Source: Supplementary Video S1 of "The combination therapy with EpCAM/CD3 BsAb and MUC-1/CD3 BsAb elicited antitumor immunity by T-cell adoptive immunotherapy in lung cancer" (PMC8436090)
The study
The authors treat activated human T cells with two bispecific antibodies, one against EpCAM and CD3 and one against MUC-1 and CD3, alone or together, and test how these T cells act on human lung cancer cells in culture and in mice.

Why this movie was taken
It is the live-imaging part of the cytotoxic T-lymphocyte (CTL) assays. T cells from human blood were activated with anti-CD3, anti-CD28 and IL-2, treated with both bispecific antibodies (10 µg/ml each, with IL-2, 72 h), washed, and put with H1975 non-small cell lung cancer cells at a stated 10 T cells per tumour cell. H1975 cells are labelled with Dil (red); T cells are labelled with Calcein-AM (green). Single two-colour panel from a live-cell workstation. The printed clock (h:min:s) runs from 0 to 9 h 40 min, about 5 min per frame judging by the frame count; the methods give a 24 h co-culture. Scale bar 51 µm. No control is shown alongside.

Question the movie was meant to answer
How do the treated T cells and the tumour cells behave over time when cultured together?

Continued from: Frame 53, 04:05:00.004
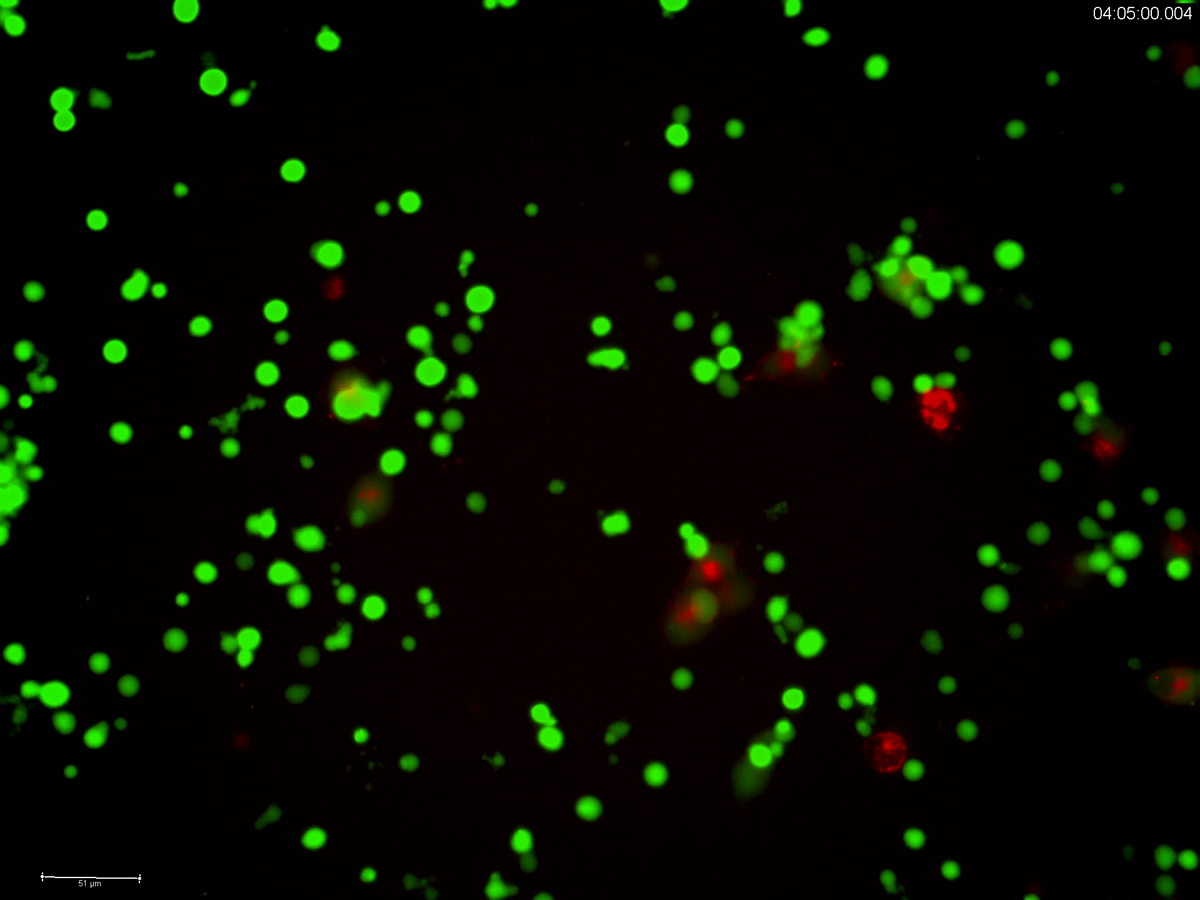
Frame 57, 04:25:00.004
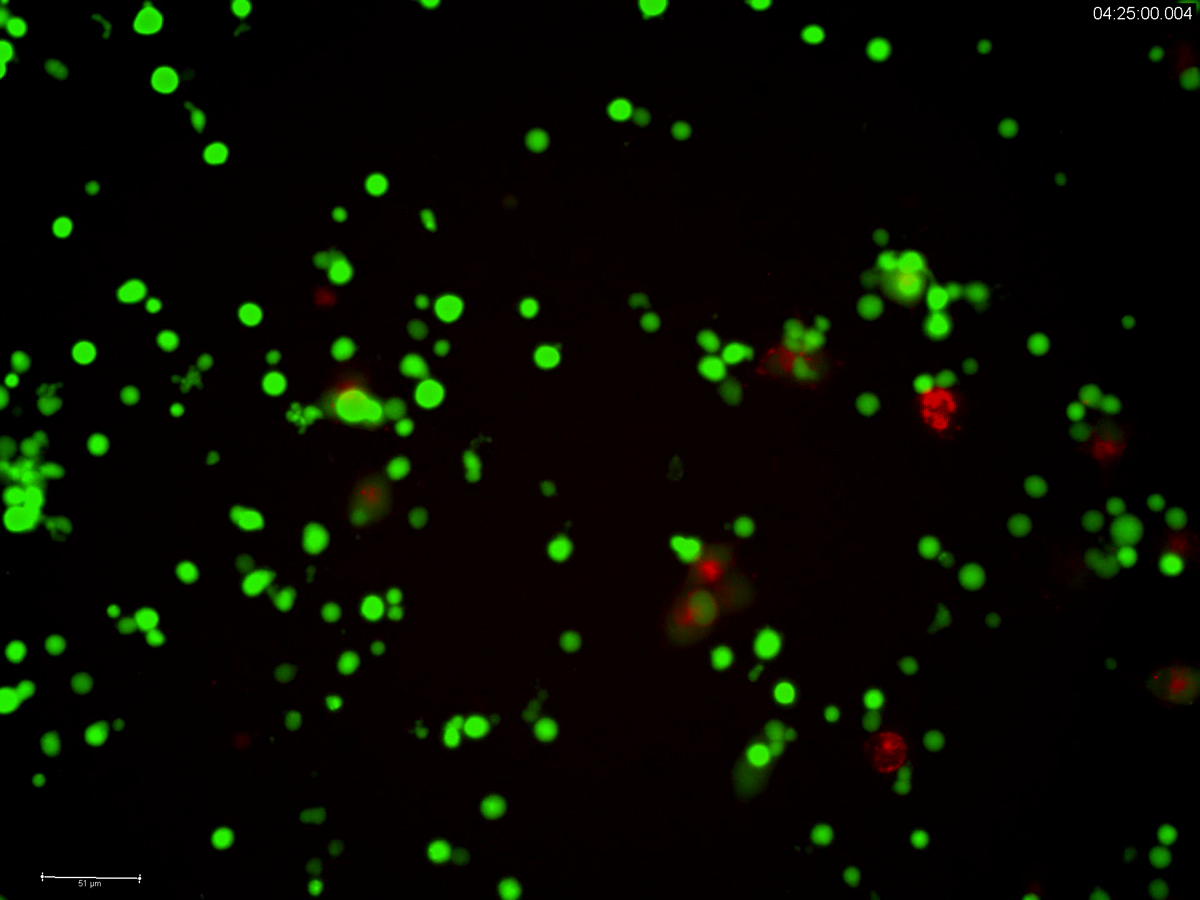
T cells are showing possible damage while contacts keep shifting; no further H1975 cell clearly loses its membrane barrier. Beside the left-hand target, a smooth, round T cell becomes lobed by 4 h 10 min, reaches toward the target, then dims into a granular cluster by 4 h 25 min. That sequence resembles apoptotic blebbing, though strong ruffling remains possible. A bright T cell beside the lower left H1975 cell disappears between 4 h 10 and 4 h 15 min, either through sudden calcein loss or by leaving focus. Neither event identifies a cause.

On the left-hand target, the returned haze shrinks back as T cells pack along one side, exposing the DiI-labelled core. This favours shifting T cells over leakage, without excluding it. On the upper round target, T cells leave part of the body and string outward, showing DiI beneath persistent calcein, while those on the spread target loosen. The older granular T cell keeps drifting as loosely joined pieces.

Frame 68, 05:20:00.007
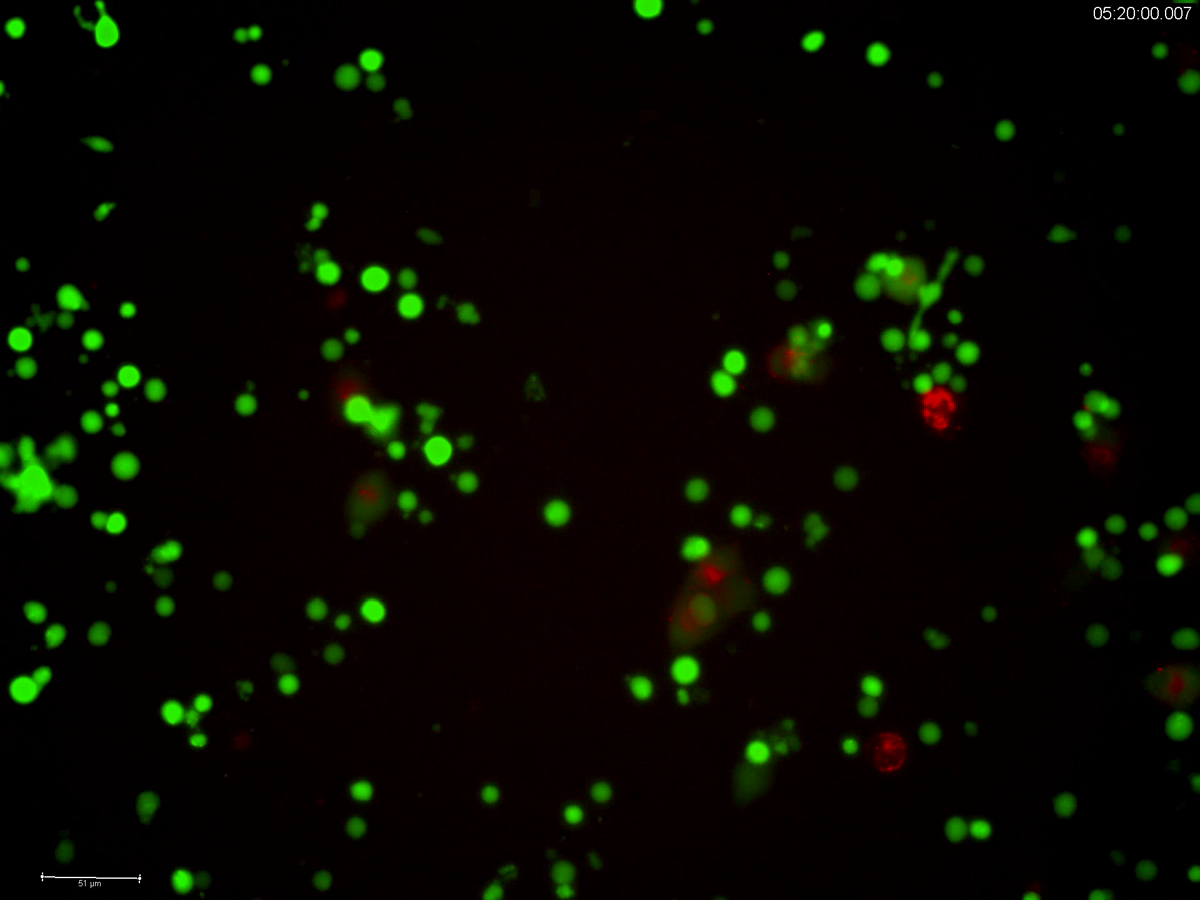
The attached T cells are uncovering several H1975 cells that have survived hours of contact, and one of these now retracts, but no further tumour cell clearly loses its membrane barrier. The spread target draws in its pointed ends, and its DiI-labelled body shortens from about 34 to 25 µm by 5 h 10 min while a faint calcein haze remains. It is probably losing its grip on the substrate, an early sign of damage or a response to the T cells pulling on it.

On the upper round target, T cells string outward from about 4 h 45 min and leave much of the body bare by 5 h 20 min. Calcein persists there over faint DiI, so the membrane probably still holds. Two narrow T cells, each roughly 20 µm long, lie end to end beside it, as crawling or tethered cells might.

The left-hand pile briefly climbs over its target, then reaches away, and the exposed DiI-labelled core shows little calcein, consistent with the earlier dye being mostly in T cells.

The lower left H1975 cell keeps its calcein. The T cell overlapping its lower margin loses over half its signal between 4 h 35 and 4 h 40 min, leaving a dim bulge there, probably a T cell that leaked its dye, or a bleb exposed when it left. T cells gather at one permeabilised remnant and leave the other, so adhesion does not track target viability.

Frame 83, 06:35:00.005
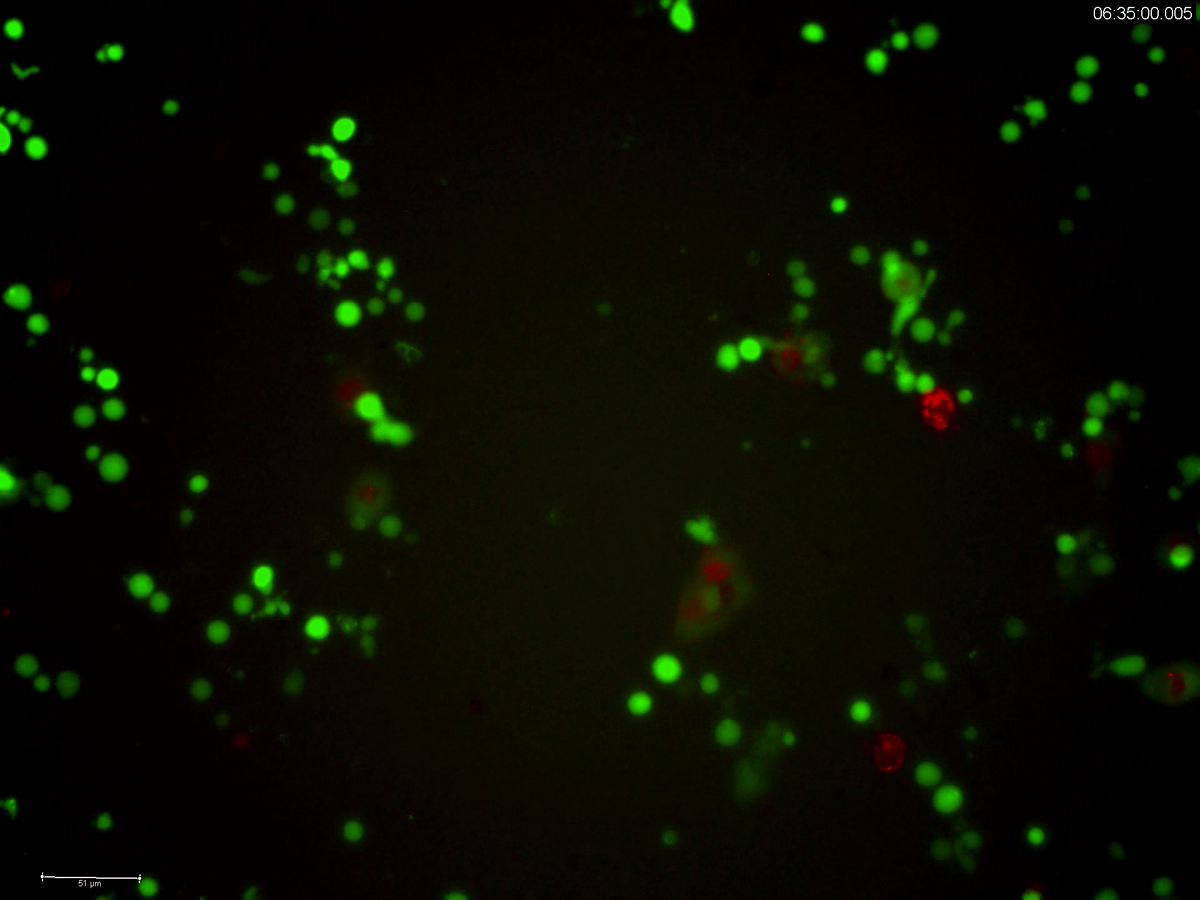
The H1975 targets mostly outlast this interval, with no clear new membrane failure, while free T cells thin out in the centre. One stays nearly still there until 6 h 10 min, then is gone by 6 h 20 min, by detaching or losing its dye. A diffuse calcein background rises from about 5 h 45 min; leaked dye could contribute, but changed background or exposure could too, and it makes faint calcein in tumour cells harder to judge.

The spread target stays a compact, rounded body, so its retraction was not reversed. A T cell beside it reaches its DiI-labelled core through a thin process, probably an active protrusion or tether. On the upper round target the narrow T cells draw back against the body, which still holds calcein. The elongated dim body loses its bright T cell by 6 h and looks more diffuse, so damage is possible.

Below the lower left H1975 cell, gathered T cells become small, uneven pieces, suggesting fragmentation. A different granular T cell, hollow and dim, drifts about 70 µm out of the centre and stops beside the left-hand target by about 5 h 50 min, so it may have caught on the substrate, although several left-hand neighbours barely move either. The granular T cell followed earlier had by then been carried toward the left edge.

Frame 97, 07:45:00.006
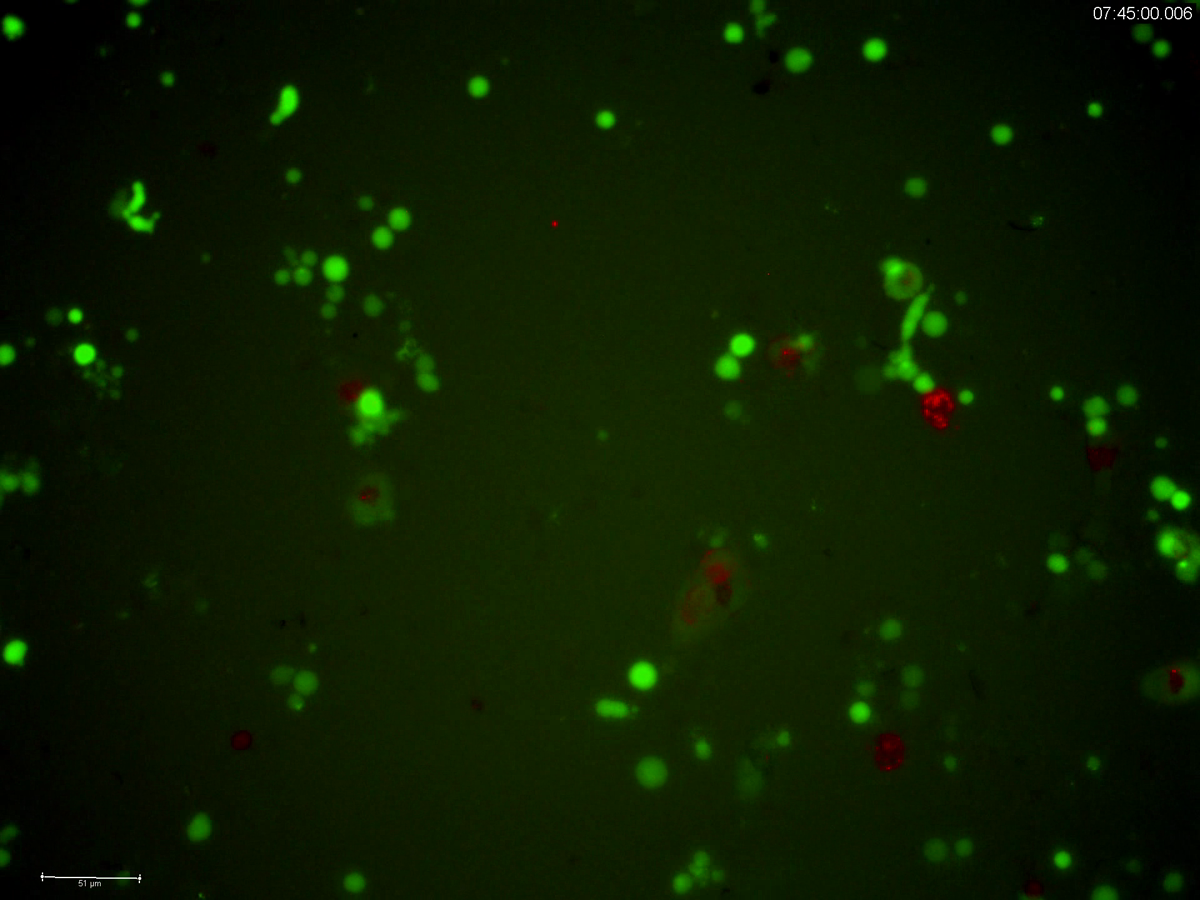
The T cells are now losing numbers and integrity faster than the H1975 targets are visibly failing. On the left, one of two adjacent smooth T cells turns into a cluster of small calcein-positive pieces between 7 h 10 and 7 h 20 min, and its partner is gone by 7 h 45 min. The first change resembles apoptotic fragmentation; the cause is unknown. The T cell on the trio also flattens, dims and leaves only small pieces.

The rounded spread target no longer shows calcein above the background from about 7 h 05 min, and calcein in the trio barely exceeds it. Gradual leakage is possible in both, most plausibly in the spread target because it had already retracted, but neither can be separated from lost contrast. The upper round target clearly retains dye although most T cells have left it. At the right edge, by contrast, T cells gather around a DiI-labelled core, so target engagement continues.

Some T cells remain vigorous: a bright, V-shaped pair keeps bending in place from 7 h onward. The hollow granular T cell beside the left-hand target stays put for the whole interval, supporting attachment there.

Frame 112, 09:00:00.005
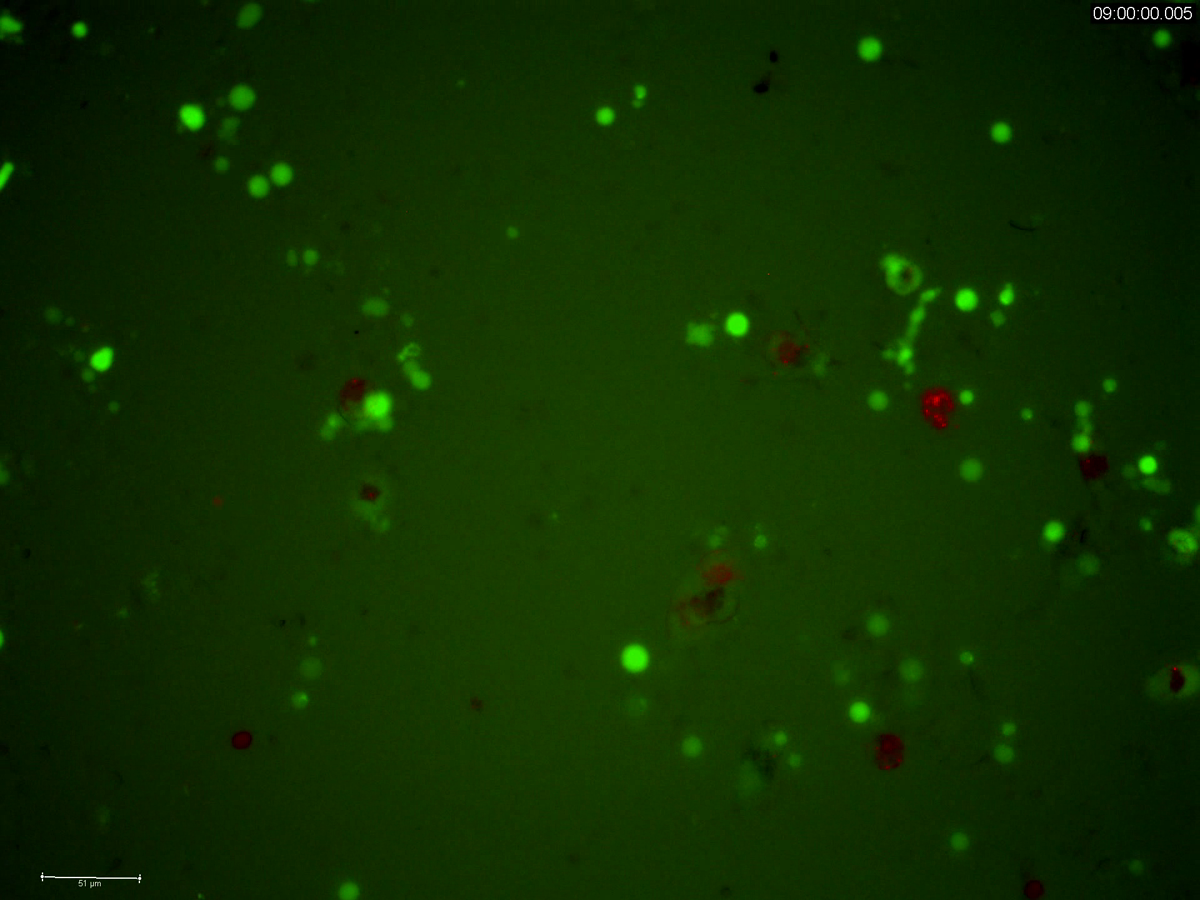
T cells keep losing calcein, while several H1975 sites now look more damaged. Below the trio, a large T cell dims in place by 8 h 15 min and is gone by 8 h 20 min, and a bright one fades almost in place between 8 h 55 and 9 h. Both favour dye leakage over detachment. Another at upper left disappears between 8 h 35 and 8 h 45 min and could have leaked or left focus.

The lower left H1975 cell loses its broad calcein-positive outline from about 8 h 10 min, leaving a thin halo and lobes below its DiI-labelled core. Shrinkage with partial leakage is likely, though T cell fragments could form the lobes. The trio's last calcein above background dwindles gradually and dark bodies deepen inside a thin outline, so slow leakage and condensation are plausible. These dark features are shadows against the calcein-rich medium and do not by themselves show membrane failure. Thin straight strands radiate from the shrunken spread target, probably retraction fibres.

The upper round target keeps a calcein rim but its centre fades steadily, while the narrow T cell beside it becomes thin and beaded. The V-shaped pair moves toward the left edge, ending its stay in place. T cells persist on the left-hand target, so loss of function is not uniform.

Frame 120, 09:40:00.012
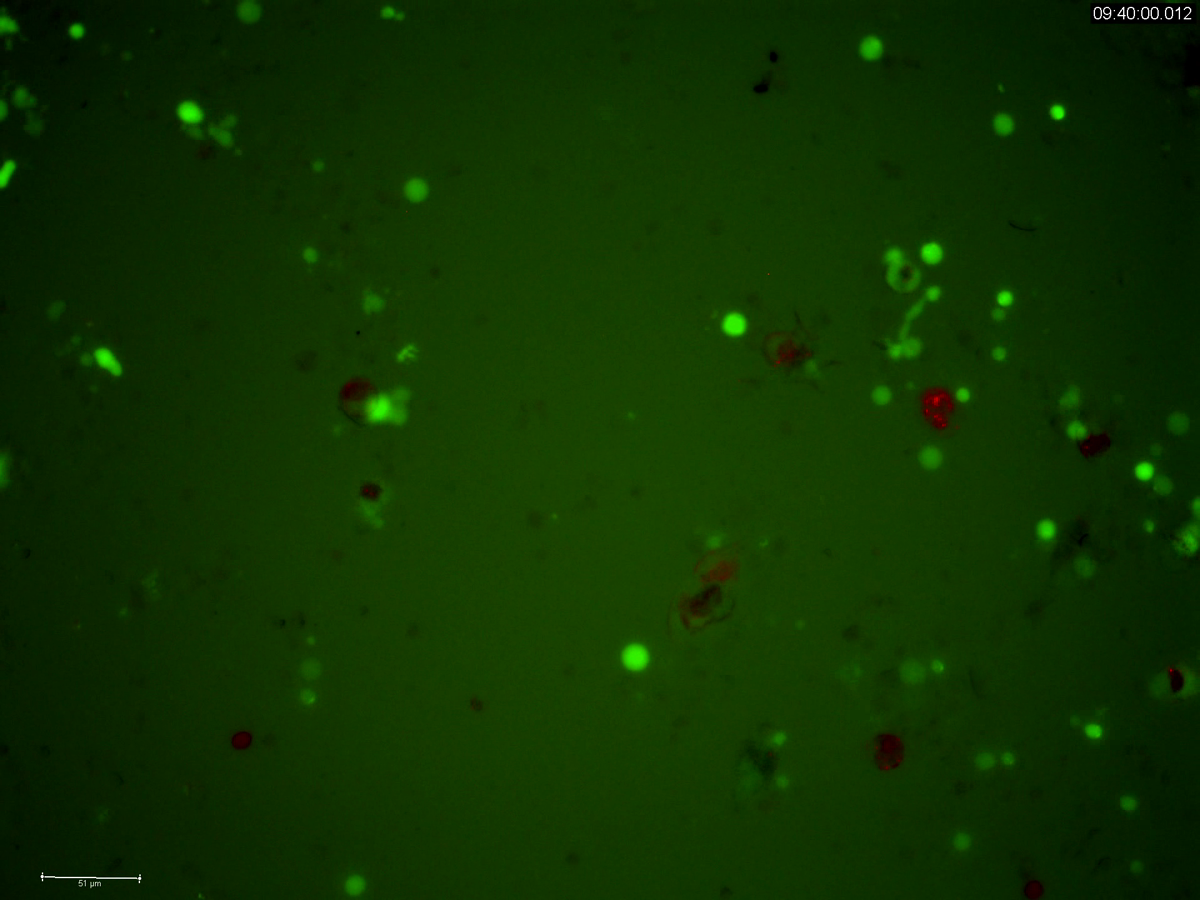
T cell loss continues to the end of the movie, while several H1975 cells now look shrunken and empty rather than intact. The spread target remains a rounded body a little over 20 µm across among thin strands, no larger than four hours earlier, and the trio contains dark, condensed-looking bodies inside thin outlines. Neither shows calcein above background, which fits leaky or dying cells but not visible swelling. T cells shift off one side of the left-hand target and expose its rounded outline beside the DiI-labelled core; its labelled body is smaller than at the start. Such outlines show up as shadows against the calcein-rich medium, so they cannot prove lysis. The upper round target still keeps a calcein rim although its centre has nearly faded to background, so killing is incomplete, and a bright T cell moves to its edge after 9 h 5 min, so contacts still form.

A T cell beside the spread target rounds up by 9 h 15 min and is carried about 160 µm in 20 minutes, near 8 µm/min, before coming to rest by 9 h 30 min, so it has lost its hold. Another below the trio disappears between 9 h 35 and 9 h 40 min, by dye leakage or leaving focus.

Overall, T cells attach and remodel repeatedly, and some targets die, but both populations deteriorate; without a control, antibody-driven killing remains unproven.

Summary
The T cells carry bispecific antibodies meant to bridge CD3 to EpCAM or MUC-1 on H1975 cells, so contact can trigger killing whatever their own receptor recognises. By 1 h 15 min about 200 calcein-positive T cells surrounded fewer than 20 targets and gathered unevenly on them. One H1975 cell condensed between 35 and 40 min. Two others abruptly lost calcein they had taken up, by about 60 and 105 min, which fits membrane failure; the second swelled from about 17 to 21 µm first, so its end was probably lytic. From about 1 h 45 min to 5 h, T cells repeatedly spread, packed together and loosened on the same targets, while others drifted past in slow flow that turned toward the left between about 3 h 40 min and 4 h 05 min. Several tumour cells kept calcein through hours of contact. The spread target retracted between 4 h 25 and 5 h 10 min and had no calcein above background by about 7 h 05 min. After about 6 h T cells dimmed, fragmented or disappeared, and background calcein signal rose. By 9 h 40 min the lower left target had lost its broad calcein outline, and the trio and spread target looked shrunken and empty of calcein, probably dying or dead. The upper round target, smaller and fading at its centre, kept a calcein rim.

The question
Partly. The movie clearly shows T cells accumulating on H1975 cells and remodelling long-lived contacts (2 h 20 min, 3 h 20 min, 4 h 25 min). Some tumour cells collapse or leak early (35 min to 1 h 50 min), and others look damaged late (retraction from 4 h 25 min, calcein loss from about 7 h). Killing is neither fast nor complete in this field, and T cells decline too, to roughly 60 visible at the end. In other solid-tumour targets, single contacts often fail and several sublethal hits must add up (PMC8410835), so slow death after repeated contacts would not be surprising. The movie does not show that the antibodies cause the contacts or the deaths: no unarmed T cells or tumour cells alone are shown, one target failed with few T cells touching it, and rising background obscures late calcein loss and turns cell edges into shadows that can be mistaken for swelling. It also ends well before 24 h.

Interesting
First, H1975 cells acquire calcein, including the sparsely contacted trio (2 h 20 min). T cells and tumour cells brighten over the same early period, so both probably convert residual dye, though contact transfer is possible; uptake is fairly certain, the route is not. Tumour cells given only the T cell wash medium, or T cells carrying a covalent dye, would separate these.

Second, T cells cluster reversibly without visible targets (left edge, 2 h 20 min to 4 h 25 min). Activated human T cells can express MUC-1 on their surface (PMC6204366), so the MUC-1 antibody might bridge T cells to each other; ordinary integrin adhesion is equally plausible. I am confident of the clusters, not the cause. Single-antibody and unarmed T cells, with LFA-1 or MUC-1 blockade, would test it.

Third, T cells lose calcein and fragment, increasingly after 6 h. Activation-induced death, fratricide, phototoxicity or dye efflux could explain this; the decline is clear, but death is only probable. Annexin V and a dead-cell dye, with T cells alone and fewer exposures, would distinguish them.

